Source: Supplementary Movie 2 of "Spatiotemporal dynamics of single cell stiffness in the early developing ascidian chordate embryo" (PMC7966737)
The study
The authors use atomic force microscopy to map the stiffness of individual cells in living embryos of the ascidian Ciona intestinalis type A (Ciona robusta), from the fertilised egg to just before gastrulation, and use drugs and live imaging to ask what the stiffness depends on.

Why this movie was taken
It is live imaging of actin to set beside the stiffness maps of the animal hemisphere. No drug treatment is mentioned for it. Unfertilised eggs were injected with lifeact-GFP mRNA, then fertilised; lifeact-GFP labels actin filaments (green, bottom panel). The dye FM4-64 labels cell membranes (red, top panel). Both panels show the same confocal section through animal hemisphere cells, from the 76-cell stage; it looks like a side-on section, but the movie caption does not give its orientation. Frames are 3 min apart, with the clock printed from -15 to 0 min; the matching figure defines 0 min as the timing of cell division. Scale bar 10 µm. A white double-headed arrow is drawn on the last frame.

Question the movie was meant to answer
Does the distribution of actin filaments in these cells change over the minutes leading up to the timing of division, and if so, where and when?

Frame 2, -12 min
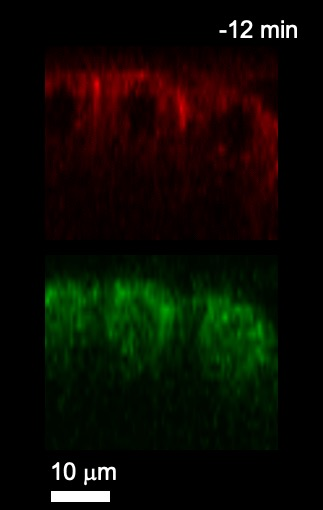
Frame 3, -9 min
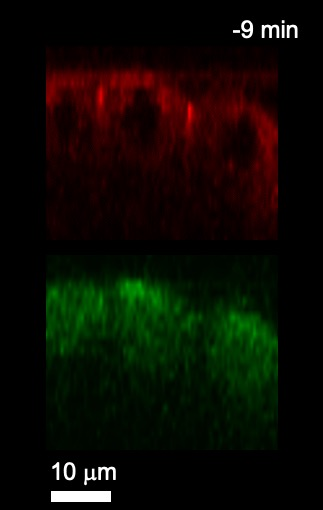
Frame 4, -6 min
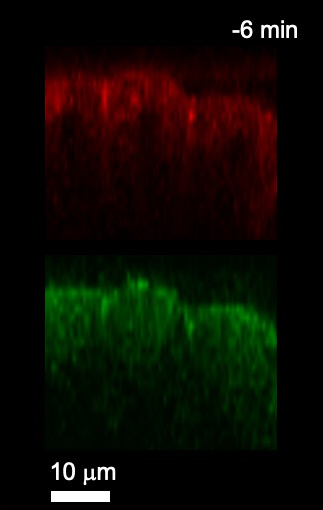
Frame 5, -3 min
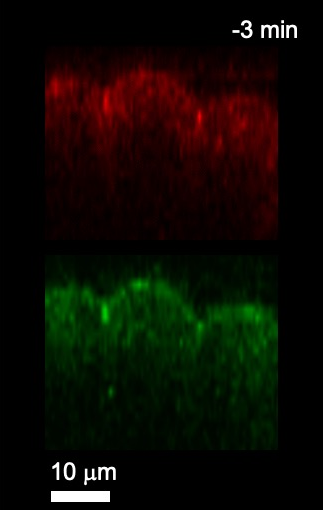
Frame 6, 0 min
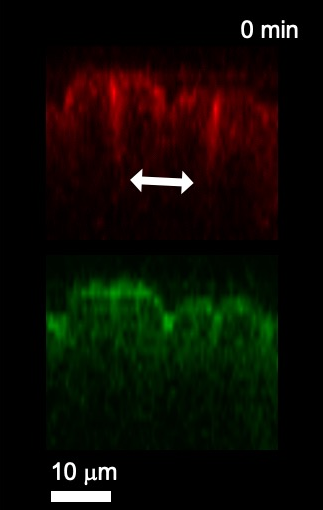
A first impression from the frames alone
Surface relief inverts: a junctional groove becomes a plateau while the former apex becomes a furrow. Seen: at -3 min the left contact lies in a groove about 4 µm below the middle cell's apex. At 0 min the same contact, identified by its FM4-64 line, sits on a level plateau shared by two cells, and a groove cuts the apex between the contacts. Inference: as each mother cleaves, her daughter presses against the daughter of the neighbouring mother, so for a few minutes the surface is paired by non-sister cells. Known mitotic rounding explains the dome but not the rapid filling of the junctional groove. Ingression could push cytoplasm outward to the old contacts, or junctional tension could drop as the contact's actin weakens. Such a switch would move the tall and low sites within one AFM mapping interval. Caveat: contact identity across the 3 min gap relies on spacing and the arrow; a sideways drift of about half a cell would mimic the result.

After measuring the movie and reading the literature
Division furrow replaces groove between two neighbouring cells
In one sea squirt embryo, a dip between two neighbouring cells fills within about three minutes while the raised top of the dividing cell is cut by a furrow, fully so at one of the two contacts that could be measured; the paper's own height profile of a dividing cell shows much the same without comment.

The test that would settle this, following each contact continuously through the 3 min gap, cannot be run. Matching the last two frames was ambiguous, and in the actin channel it favoured a leftward slip that would explain the result away. What follows is one cell, one division, one section.

Animal cells of this sea squirt embryo dome before dividing, and the contacts between them sink. The reader saw the relief flip at division. The pixels agree at 1 of 2 contacts. The left contact deepens from about 0.3 µm to 3 µm, then is 0.5 µm deep at 0 min, while a furrow halfway between the contacts lies about 5 µm below it. Both dyes and all local thresholds agree. The right contact shrinks from about 5 to 2 µm and stays grooved, though still above the furrow.

Contact identity is likely, not proven. In its favour, the lines drift steadily rightward, deep membrane lines sit on the bulges at 0 min, furrows flank the left contact at 9.2 and 9.3 µm, and the authors outline the cell this way. In the en-face movie new furrows first show little membrane line. Against it, new walls there brighten within a frame or two, and the right line makes an unusually large last step.

The paper's own AFM profile of a dividing animal cell shows much the same. In image 5 the right boundary is lowest; in image 6 it is nearly level and the furrow lies below both boundaries, though the left is not levelled. So again 1 of 2 boundaries is levelled. A vegetal cell profiled the same way does not show it: the furrow is a shallow dip and at least one boundary is lower in all four images. The claim is therefore limited to animal cells. Supplementary Figs 3 and 5 have no line profiles and could not be counted.

Mechanism is untested. Falling junctional tension is not favoured: AFM boundary stiffness is still near 200 Pa when the groove has gone, and right-contact actin hardly changes, although left-contact actin does fall from 178 to 139. Daughters pressing together or displaced cytoplasm remain inference.

The best explanation is mitotic doming followed by near-synchronous cleavage. Partial rounding with apical expansion is known in ascidians (PMC5319837), and the source paper plots the key profile. All that is left as new is the remark that non-sister daughters briefly share a bulge. Interest is low.

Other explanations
1. Misidentified contact: the 0 min grooves are old contacts displaced about 30-40 px left, and the bright lines are new sister walls. About 14%. Test needed: continuous tracking at 10-20 s; cannot be run. Registration test: ambiguous, green favours this rival. For: plateau heights resemble the old high and low cells; in Movie 1 a new wall reaches or exceeds old-contact brightness by the arrow frame (18.2 against 12.6 and 16.4) or the next (34 and 29). Against: reverses steady rightward drift; needs a deep flush wall with no furrow within 3 min while old contacts lose their lines; in Movie 1 frame 20 the new furrow has little line (2.7-4.1; old contacts mostly 9-17); in AFM #6 the furrow, not a boundary, is lowest.

2. Groove fills because junctional tension or actin falls. About 10% as main cause (may coexist with the best explanation). For: left-contact lifeact peak falls 178 to 139. Against: right-contact actin 119 to 116 while its groove shrinks; AFM boundary stiffness near 200 Pa in #5 and #6, falling in #7. Stiffness is an imperfect proxy, and slopes limit AFM.

3. Change of section plane or tilt. About 5%. For: ~3 min sampling, 2 µm z steps, drift. Against: relief of several µm agrees in both dyes, and AFM has similar relief.

4. Threshold artefact. About 1%. Against: holds at all three local thresholds in both dyes; the trace finds the visible grooves.

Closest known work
PMC7966737 (source, opened by keyword, plus figures): nearest. Same stage and hemisphere; its AFM profile has the furrow replacing a boundary as the lowest point. Left as new: only the remark that the old contact lies on a bulge shared by non-sisters.

PMC5319837 (Dumollard 2017, opened by keyword): ascidian blastomeres partly round up and expand apically at mitosis (apical ratio 0.15-0.23 to 0.42-0.56), and ectoderm and endomesoderm divisions alternate. Same: doming and layer-wise timing. Differs: no surface profile through cytokinesis in the passages read.

PMC8691831, PMC4978527, PMC10703677 (abstract openings only, not opened): division geometry and force inference in ascidians or embryos; surface relief at cytokinesis not mentioned there.

All 9 searches made found no paper stating the inversion; they match only titles and abstracts, so absence is weak evidence.

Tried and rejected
- Registration as an identity test: ambiguous, and green favours the rival.
- Global-threshold traces: fail or give outliers in the furrow.
- FM4-64 brightness as contact age: only moderate evidence, since new walls brighten fast.
- Movie 1 arrow frame, magenta column: corrupted by the arrow.
- Vegetal AFM profile as a second case: it does not show the inversion.
- Supp. Figs 3 and 5 as further counts: no line profiles.
- Fall in junctional tension: not favoured by AFM stiffness or right-contact actin.

